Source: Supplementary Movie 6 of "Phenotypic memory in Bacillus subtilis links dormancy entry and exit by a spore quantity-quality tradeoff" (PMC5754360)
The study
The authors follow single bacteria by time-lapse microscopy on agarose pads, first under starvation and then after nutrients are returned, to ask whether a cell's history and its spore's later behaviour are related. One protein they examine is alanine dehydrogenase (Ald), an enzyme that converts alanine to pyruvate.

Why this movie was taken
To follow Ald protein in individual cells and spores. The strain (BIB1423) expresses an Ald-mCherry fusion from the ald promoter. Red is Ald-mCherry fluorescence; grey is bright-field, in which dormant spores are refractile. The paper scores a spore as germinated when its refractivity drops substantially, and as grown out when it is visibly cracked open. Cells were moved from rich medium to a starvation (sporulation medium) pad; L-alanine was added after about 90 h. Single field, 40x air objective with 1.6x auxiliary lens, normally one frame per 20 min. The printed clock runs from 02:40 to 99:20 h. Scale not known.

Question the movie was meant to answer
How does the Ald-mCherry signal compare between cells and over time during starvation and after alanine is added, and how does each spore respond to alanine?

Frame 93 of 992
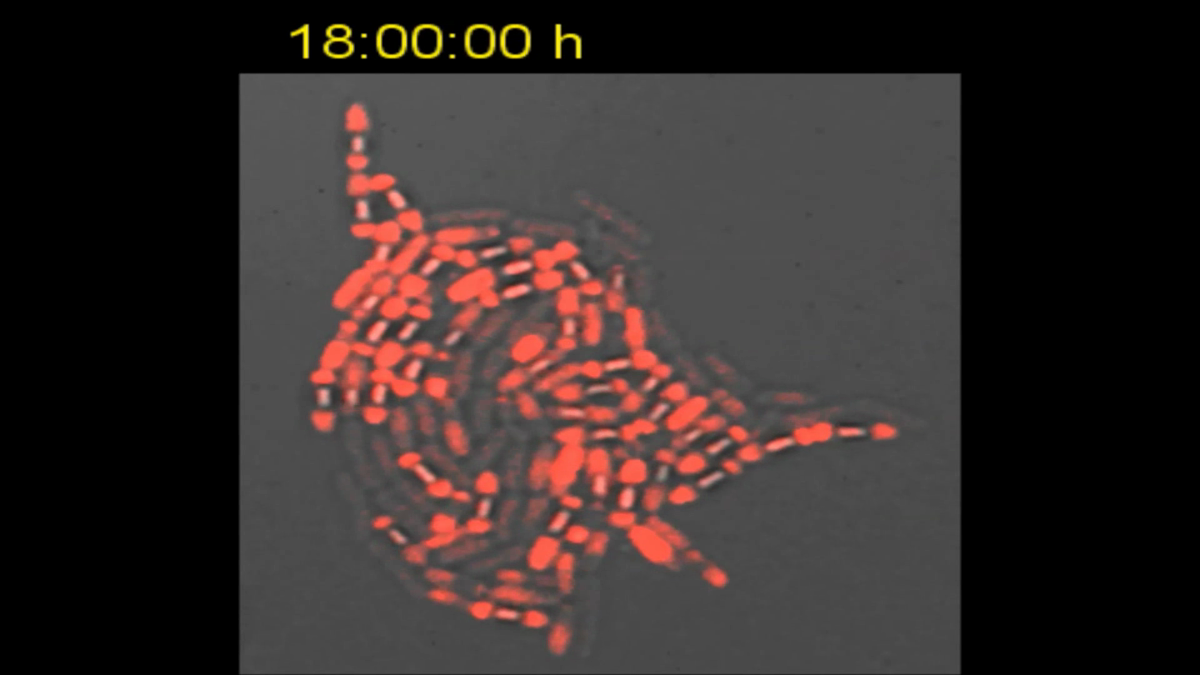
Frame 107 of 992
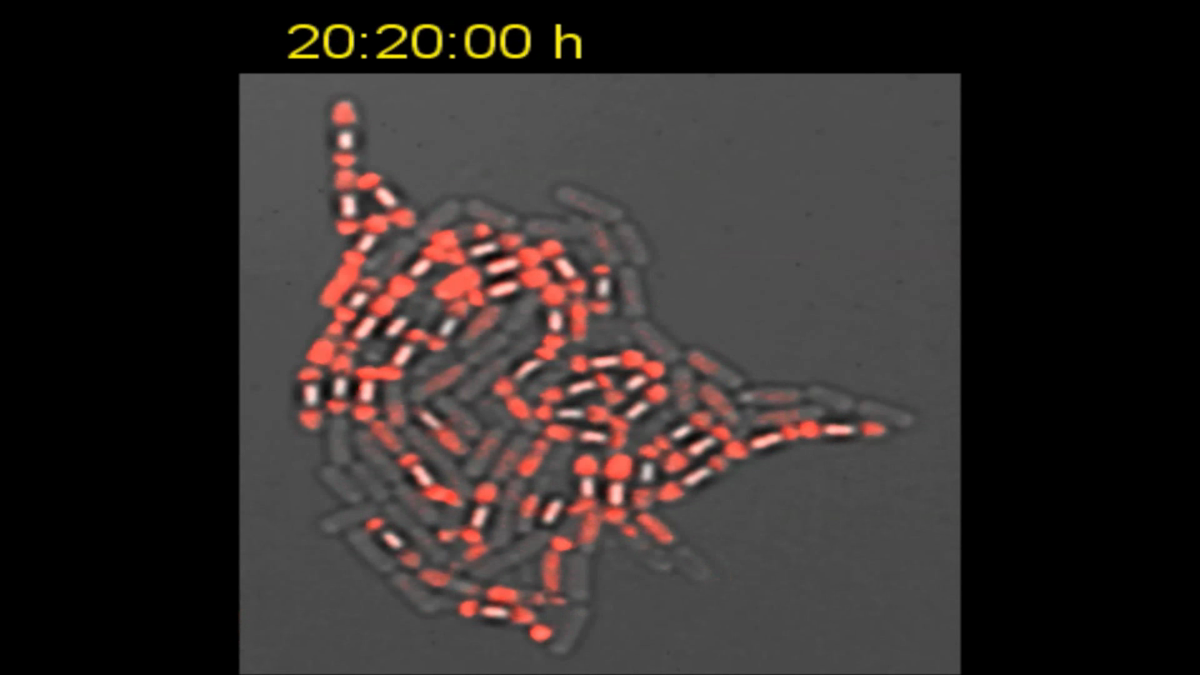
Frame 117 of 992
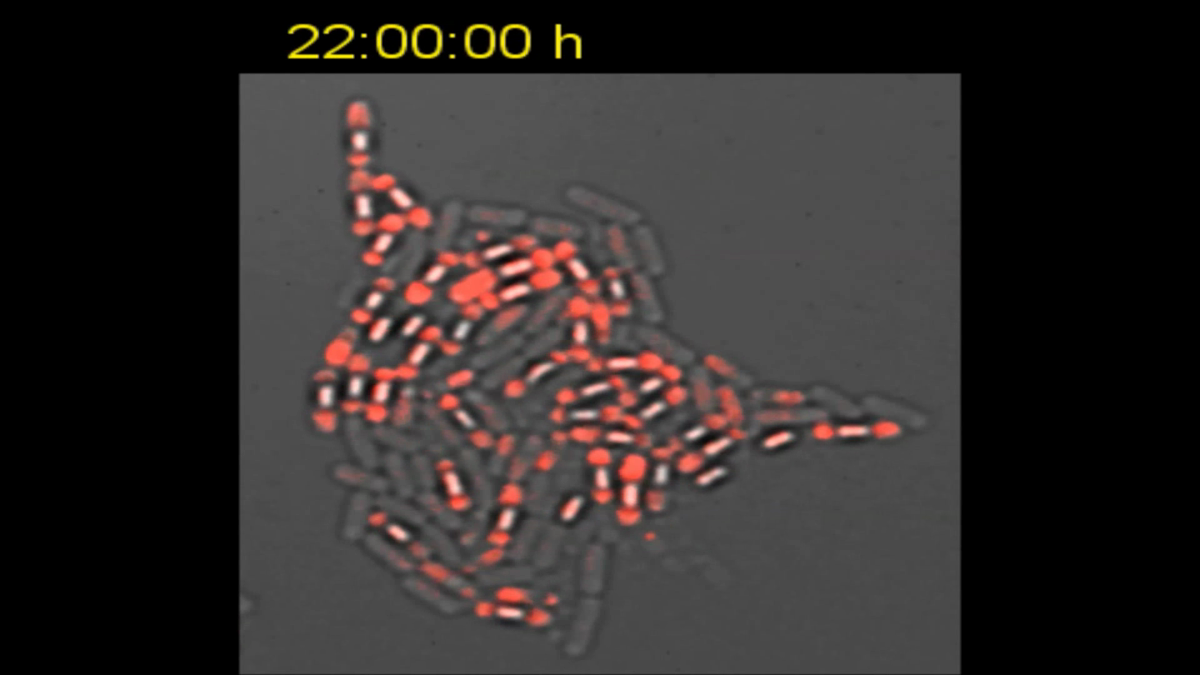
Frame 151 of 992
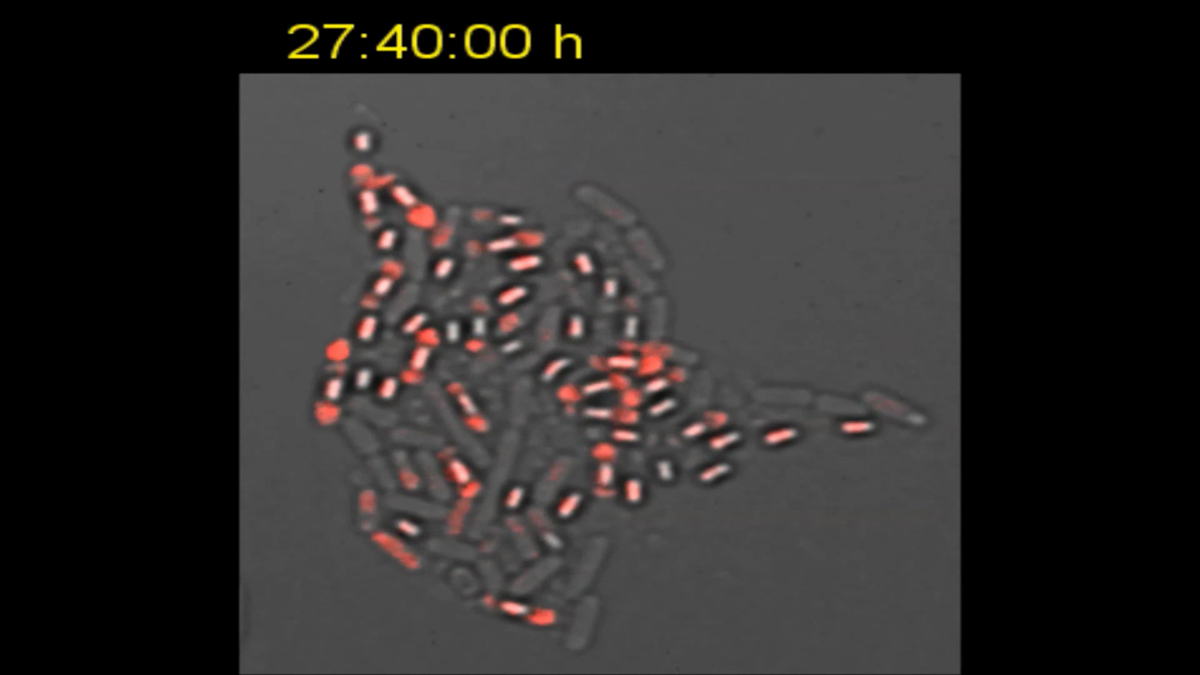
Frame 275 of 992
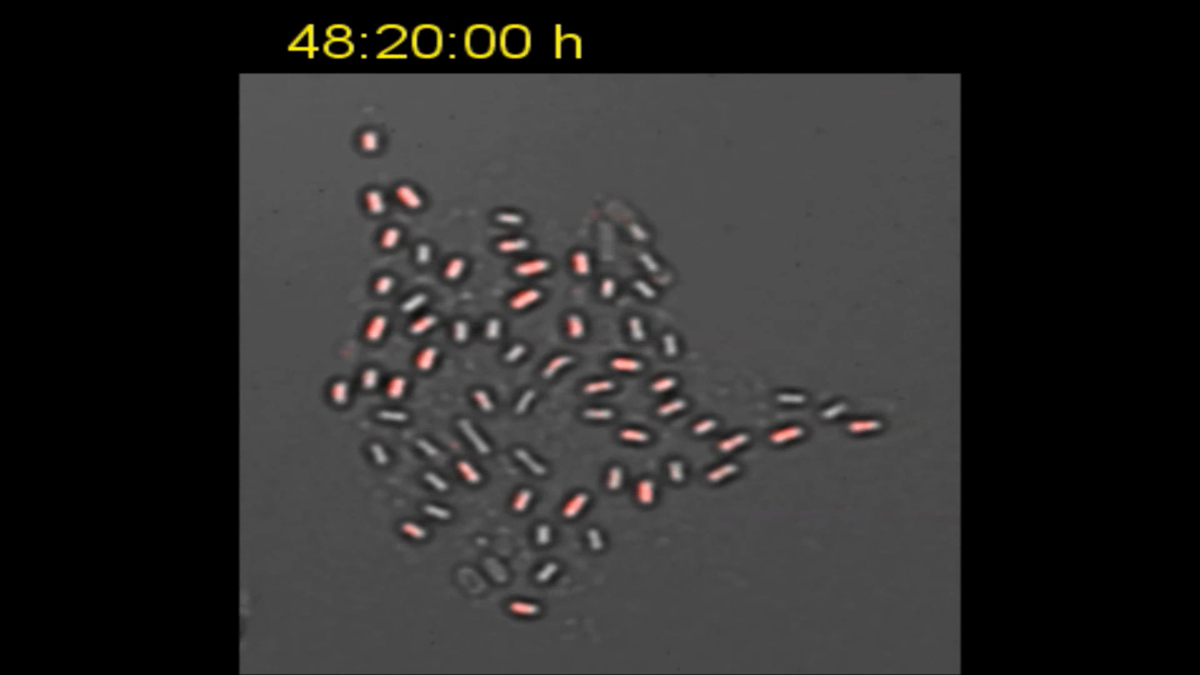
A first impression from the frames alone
Second sporulation wave from ghost-like Ald-poor rods after the first siblings lyse. Rods that had lost nearly all Ald-mCherry and stopped growing by about 16–20 h form refractile spores mainly between about 30:00 and 41:20, many hours after the first wave. This follows widespread mother-cell lysis, and the resulting spores are nearly untinted. The rods were therefore alive. Scavenging from lysed siblings, or slow Spo0A activation, could explain the delay (inference). Two waves in one microcolony would give spores of two metabolic qualities.

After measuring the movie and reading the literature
Late spores form from Ald-poor cells
In this colony 25 of 65 tracked spores form between 23 and 47 hours, after a first batch of 40, and carry almost no Ald; this is the early/late spore split the source paper already plots, and whether burst siblings feed it is untested.

What this movie cannot show comes first. No washing, lysate feeding or lysis mutant was available, and no Spo0A signal, so the cause of late sporulation is untested here. The call budget is used up, so nothing more could be run or opened.

What is seen is timing and tint in one colony. Of 65 spores followed back to first refractility, 40 appeared by 20 h and 25 between 23 and 47 h, with none in between. The late spores carry almost no Ald-mCherry: mean red excess 3 against 61. Both classes overlap at the edge, near 14–16. The late set is a broad tail, with 8 of 25 before 30 h. Two results weaken the clean gap: an automatic object count in this movie rises through 20–26 h without a pause, and 8 of 25 late tracks begin already bright, so those onsets may be late by an unknown amount.

The first reader's faint rods were not all arrested. Two measured by hand elongated between 23 and 29 h, and one seemed to divide. Nor were all viable: two lower-right rods broke up.

Early-then-late timing recurs in the wild-type counts of all four other movies opened. None carries Ald-mCherry, so low Ald in late spores was not rechecked. In a single KinA-induced colony the later rise is absent. In a single RapA-induced colony spore formation runs on to about 59 h, though a flat stretch at 17–23 h appears at a lower threshold. These fit a role for the sporulation decision circuit but do not measure lysis.

The scavenging idea got one weak test. Between 38% and 90% of early sporangia had lost their red over the span of late onsets. Yet neighbouring release did not predict late onset, 9 of 25 late spores preceded it, and lags were no tighter than shuffled ones. This gives no support for local lysate timing and leaves diffuse feeding open.

The source paper reports the finding. Its text describes delayed cells that keep dividing slowly, Fig. 2a plots the two-part timing, and Fig. 8 shows Ald-mCherry falling in late-spore progenitors and low in late spores. The movie's description names dilution. PMC3269414 describes cell-autonomous deferral of sporulation. Several figures and the Supplementary Information PDF were not opened. The observation is real in its core, needs the corrections above, and is already published.

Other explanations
(1) Lysate from siblings sets late timing: about 5%. The tests it needs (washing, lysate feeding, autolysin mutants) cannot be run on a movie. For: 38% of 40 early sporangia had lost red at the first late onset, 68% by 30 h, 90% at the last. Against: release of the three nearest early spores does not predict late onset (25 late spores, rho -0.31, p = 0.13, wrong sign for a trigger); 9 of 25 late spores appear before their neighbours' mean release; lag SD 9.6 h against 8.6 h for shuffled pairs. The test is weak because nutrients diffuse and red loss is only a proxy for lysis. Lysate feeding the late growth is not excluded. (2) Dead ghosts: rejected for the late rods that made spores; true of at least 2 rods that broke up. (3) Focus or tracking artefact: cannot make the class (rods become spores by eye) but can delay individual onsets, up to 8 of 25. (4) One continuous distribution: disfavoured by BIC and the tracked gap, but the object count shows no gap here; the late part is one broad tail (normal fit p = 0.85), not a compact wave.

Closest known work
PMC5754360 (opened in part; source): same strain, movie, two classes and low Ald in late spores. Left over from me: one colony's onset list, 2 rods seen growing, and a weak negative on local lysis. PMC3269414 (opened in passages): cells defer sporulation for several cycles by a cell-autonomous Spo0A timer and it names cannibalism as another route; different medium, no Ald-poor late spores. PMC5289222 (abstract only): slower growth raises Spo0A activity. PMC13343845 (abstract only): cannibalism as sporulation delay in biofilms; a lead, not a test. Nothing claimed as new.

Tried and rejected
Automatic rod segmentation was too noisy, so growth rests on 2 hand-measured rods. The local release-to-onset test found no link; its red-ring estimate can be contaminated by neighbours. A lower threshold gave early onsets from 10 h, probably noise. RapA flatness at 17–23 h appears at the lower threshold, which already counts 27 objects at 11 h, so may be noise. Lysis in the RapA colony was not measured and it shares a pad with WT, so it is not a lysate-free control. An earlier draft said four tinted late spores at 23–26 h (it is five, 23.3–27.0 h) and implied Fig. 7 was viewed (only its caption was read).

